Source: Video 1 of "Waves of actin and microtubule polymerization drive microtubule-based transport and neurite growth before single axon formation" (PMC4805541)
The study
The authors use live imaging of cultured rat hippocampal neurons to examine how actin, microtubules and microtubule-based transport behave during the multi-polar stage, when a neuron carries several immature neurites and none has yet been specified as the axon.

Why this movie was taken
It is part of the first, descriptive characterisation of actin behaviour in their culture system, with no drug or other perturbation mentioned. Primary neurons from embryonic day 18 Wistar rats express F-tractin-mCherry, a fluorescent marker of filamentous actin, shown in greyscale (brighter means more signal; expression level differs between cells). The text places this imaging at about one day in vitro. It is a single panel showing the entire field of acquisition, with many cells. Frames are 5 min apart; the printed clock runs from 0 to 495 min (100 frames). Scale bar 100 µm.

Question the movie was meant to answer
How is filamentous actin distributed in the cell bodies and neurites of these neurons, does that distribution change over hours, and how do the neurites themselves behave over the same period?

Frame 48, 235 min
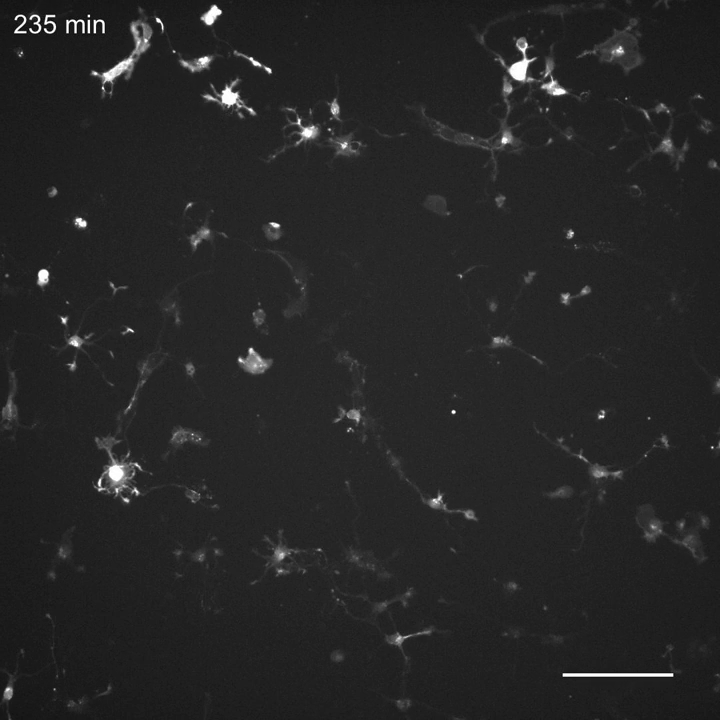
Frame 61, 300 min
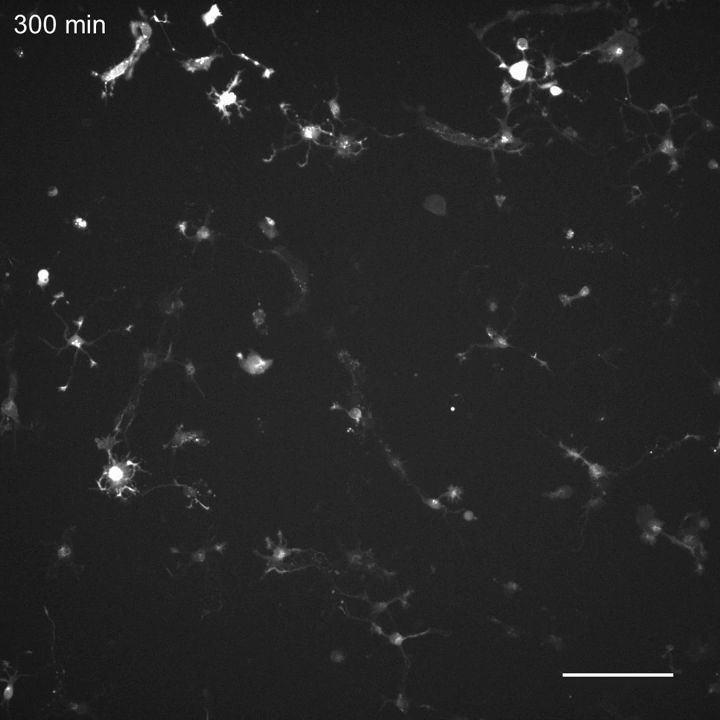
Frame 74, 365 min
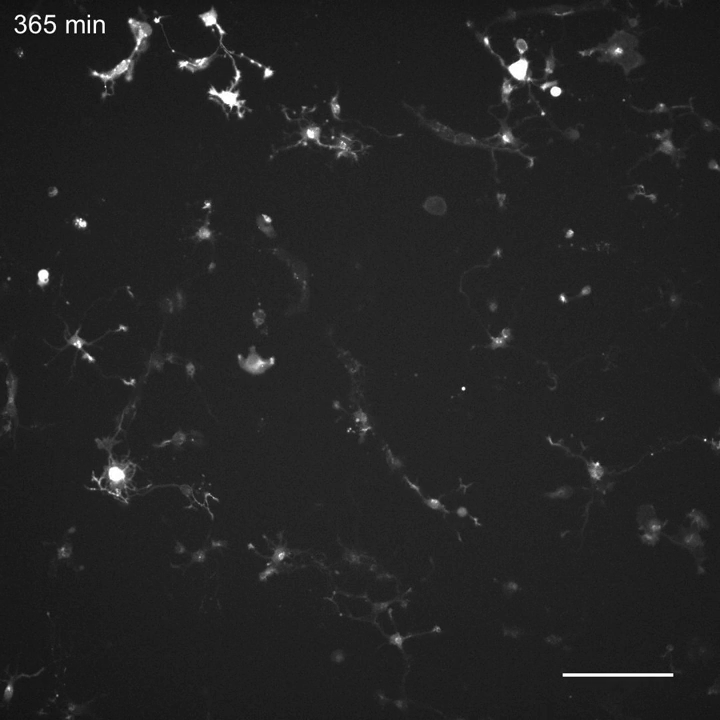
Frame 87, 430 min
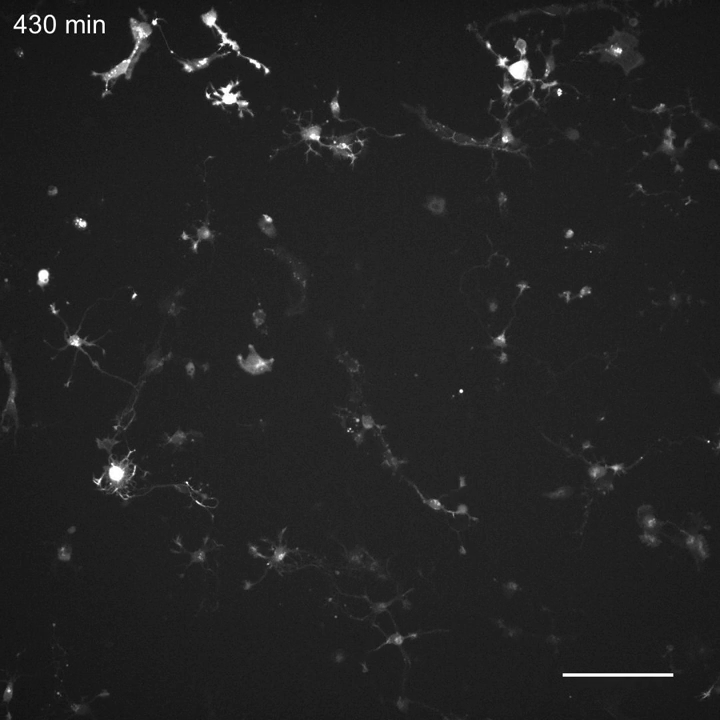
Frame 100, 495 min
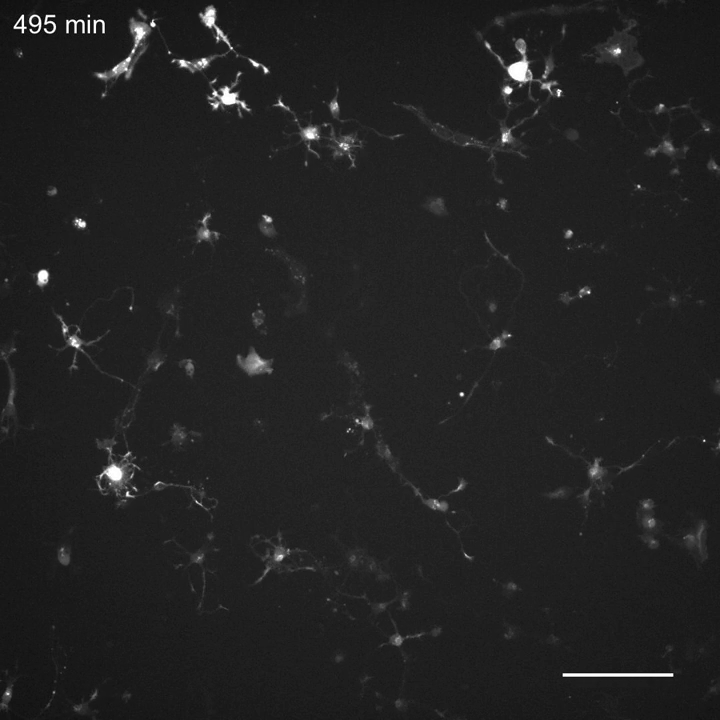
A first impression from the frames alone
The same two non-adjacent neurites carry F-actin patches together on three occasions. Seen in frames: patches lie partway along both the upper-left and lower neurites at about 235-240 min, again at about 280 min (both near their tips by 295-300 min), and again at about 420-435 min. Established knowledge: actin waves are known in these neurons, and the background gives no reason for particular sisters to be paired. Inference: one soma event might split between two preferred exits, or the two exits might share polarity or calcium input. With frequent waves in few neurites, chance coincidence remains possible.

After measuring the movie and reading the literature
Paired actin waves in two neurites: probably chance
In one young neuron, two separate branches carried travelling actin patches at the same time on three occasions, but only two of the three started together, and with so many waves in eight or so branches this much matching could easily be chance.

At one day in culture, a young hippocampal neuron sends bright actin patches from its soma out along its neurites. The first reader noticed that two neurites of one cell, upper-left and lower, carried patches together three times.

First the limits. The test that would decide, imaging at 30-60 s with calcium and microtubule-tip markers in many cells, cannot be run on this movie. The test that can be run is weak: an injected perfect 3-of-3 pairing reaches only corrected p 0.10, while 5-of-5 reaches 0.024.

The observation holds for 3 of 3 episodes. Frame sheets and kymographs show real moving waves, with no drift or splice to blame. The lower neurite had only three clear waves in 495 min, at frames 46, 55 and 81; the upper-left fired at 47, 56 and 84, with others later. So 2 of 3 pairs left the soma within one frame of each other. In the third the lower wave led by about 15 min, and one shared start is not a good account of it.

The pairing is not supported. On average 2.86 neurites carry a patch, and in 90 of 100 frames at least two do. The pair's uncorrected p is about 0.05, but corrected over pairs it is 0.19 to 0.60. With automatic onsets, whole-cell coincidence is at the shuffled level. Another pair, upper-right and lower-right, started together three times. Against this reading, every lower wave has an upper-left partner within 15 min, and hand-edited onsets show a whole-cell excess within one frame (23 against 15.2, p 0.03), inflated by two overlapping masks and gone at wider tolerance. A mild preference is not excluded. The second lower wave may also be partly a rebound of the first.

The source paper calls wave entry stochastic, and its raster of one neuron already contains two neurites with three aligned waves. Related papers describe somatic waves shared randomly among neurites or entering a single neurite.

One side finding deserves more attention. In the single cell of Video 2, an actin crescent on the soma edge clearly divides between two neighbouring neurites twice, at about 130-135 and 405-410 min. That shows one soma event can feed two exits in that cell. For the pair here it is untested: in 0 of 3 episodes was a joining arc seen, two other neurites lie between, and 5 min sampling could hide one.

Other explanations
1. One soma-edge wave divides and feeds two neurites (about 15% for at least one of the first two pairs). For: in Video 2, a single cell, a crescent on the soma edge divides into two neighbouring neurites twice, at 115-135 and 400-410 min, with a possible third at 315-325 min; both Video 1 pairs start within one frame. Against: at frames 45-47 and 54-56 no arc joins the UL and D patches, which are already separate when first seen, and two neurites (LL, W) lie between them. It cannot explain the third episode (15 min lag). Not testable at 5 min sampling.

2. Stable preference or shared trigger for these two exits (about 7%). For: 3 of 3 D waves paired within 15 min. Against: lags of 1, 1 and 3 frames, UL waves without D, corrected p 0.19-0.60. Cause untested.

3. The second D wave is partly the first coming back (about 30%; compatible with the main explanation). For: the D kymograph descends from frame 52 to 55 and then climbs; mid-shaft patches at 54-55. Against: ordinary tip collapse could look the same at 5 min sampling.

4. Imaging artefact (less than 2%). No splice, drift or focus event.

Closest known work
Nearest: PMC4805541 (source; passages and figures opened). Same phenomenon; calls wave entry stochastic and plots coincident waves in Figure 1f. Left over: no test of neurite pairs.

PMC5372798 (opened, passages): on patterned neurons, wave rate per cell is independent of neurite number, fitted by constant somatic production distributed randomly among neurites; it cites Fig S3 on directional correlation of successive waves in two branches (not seen). Differs: successive, not simultaneous, waves.

PMC13538037 (opened, passages; Nature 2026): a somatic actin oscillator sends the wave into a single neurite, stochastically. Differs: double exits not mentioned in passages read; PA-RAC1 activated at three growth cones raised actin in only one or two.

PMC5741660 (opened, passages): 2-3 waves per hour; no pairwise timing found. PMC12457675 (opened, passages): track-start recurrence; no sister-neurite pairing found.

Left as possibly new: one soma-edge wave dividing between two neurites, seen twice in one Video 2 cell. Not the reported pairing.

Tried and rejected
Drift, splice and bleaching checks: nothing that matters. UL-D circular-shift tests at 1, 2 and 3 frames, hand-edited and automatic onsets, corrected over pairs: none significant. R-R2 coincidence (p 0.009 within 1 frame) rejected because the masks share a base. LL-W (p 0.015) and UR-R2 (p 0.01) are likewise uncorrected, among 28 pairs. Occupancy overlap: UL-D 0.05 uncorrected among 27 pairs. Five other Video 1 cells and Video 2 used automatic peaks that miss waves in dim cells, so those negatives are weak. Figure 1f digitised: mixed, no consistent pattern.

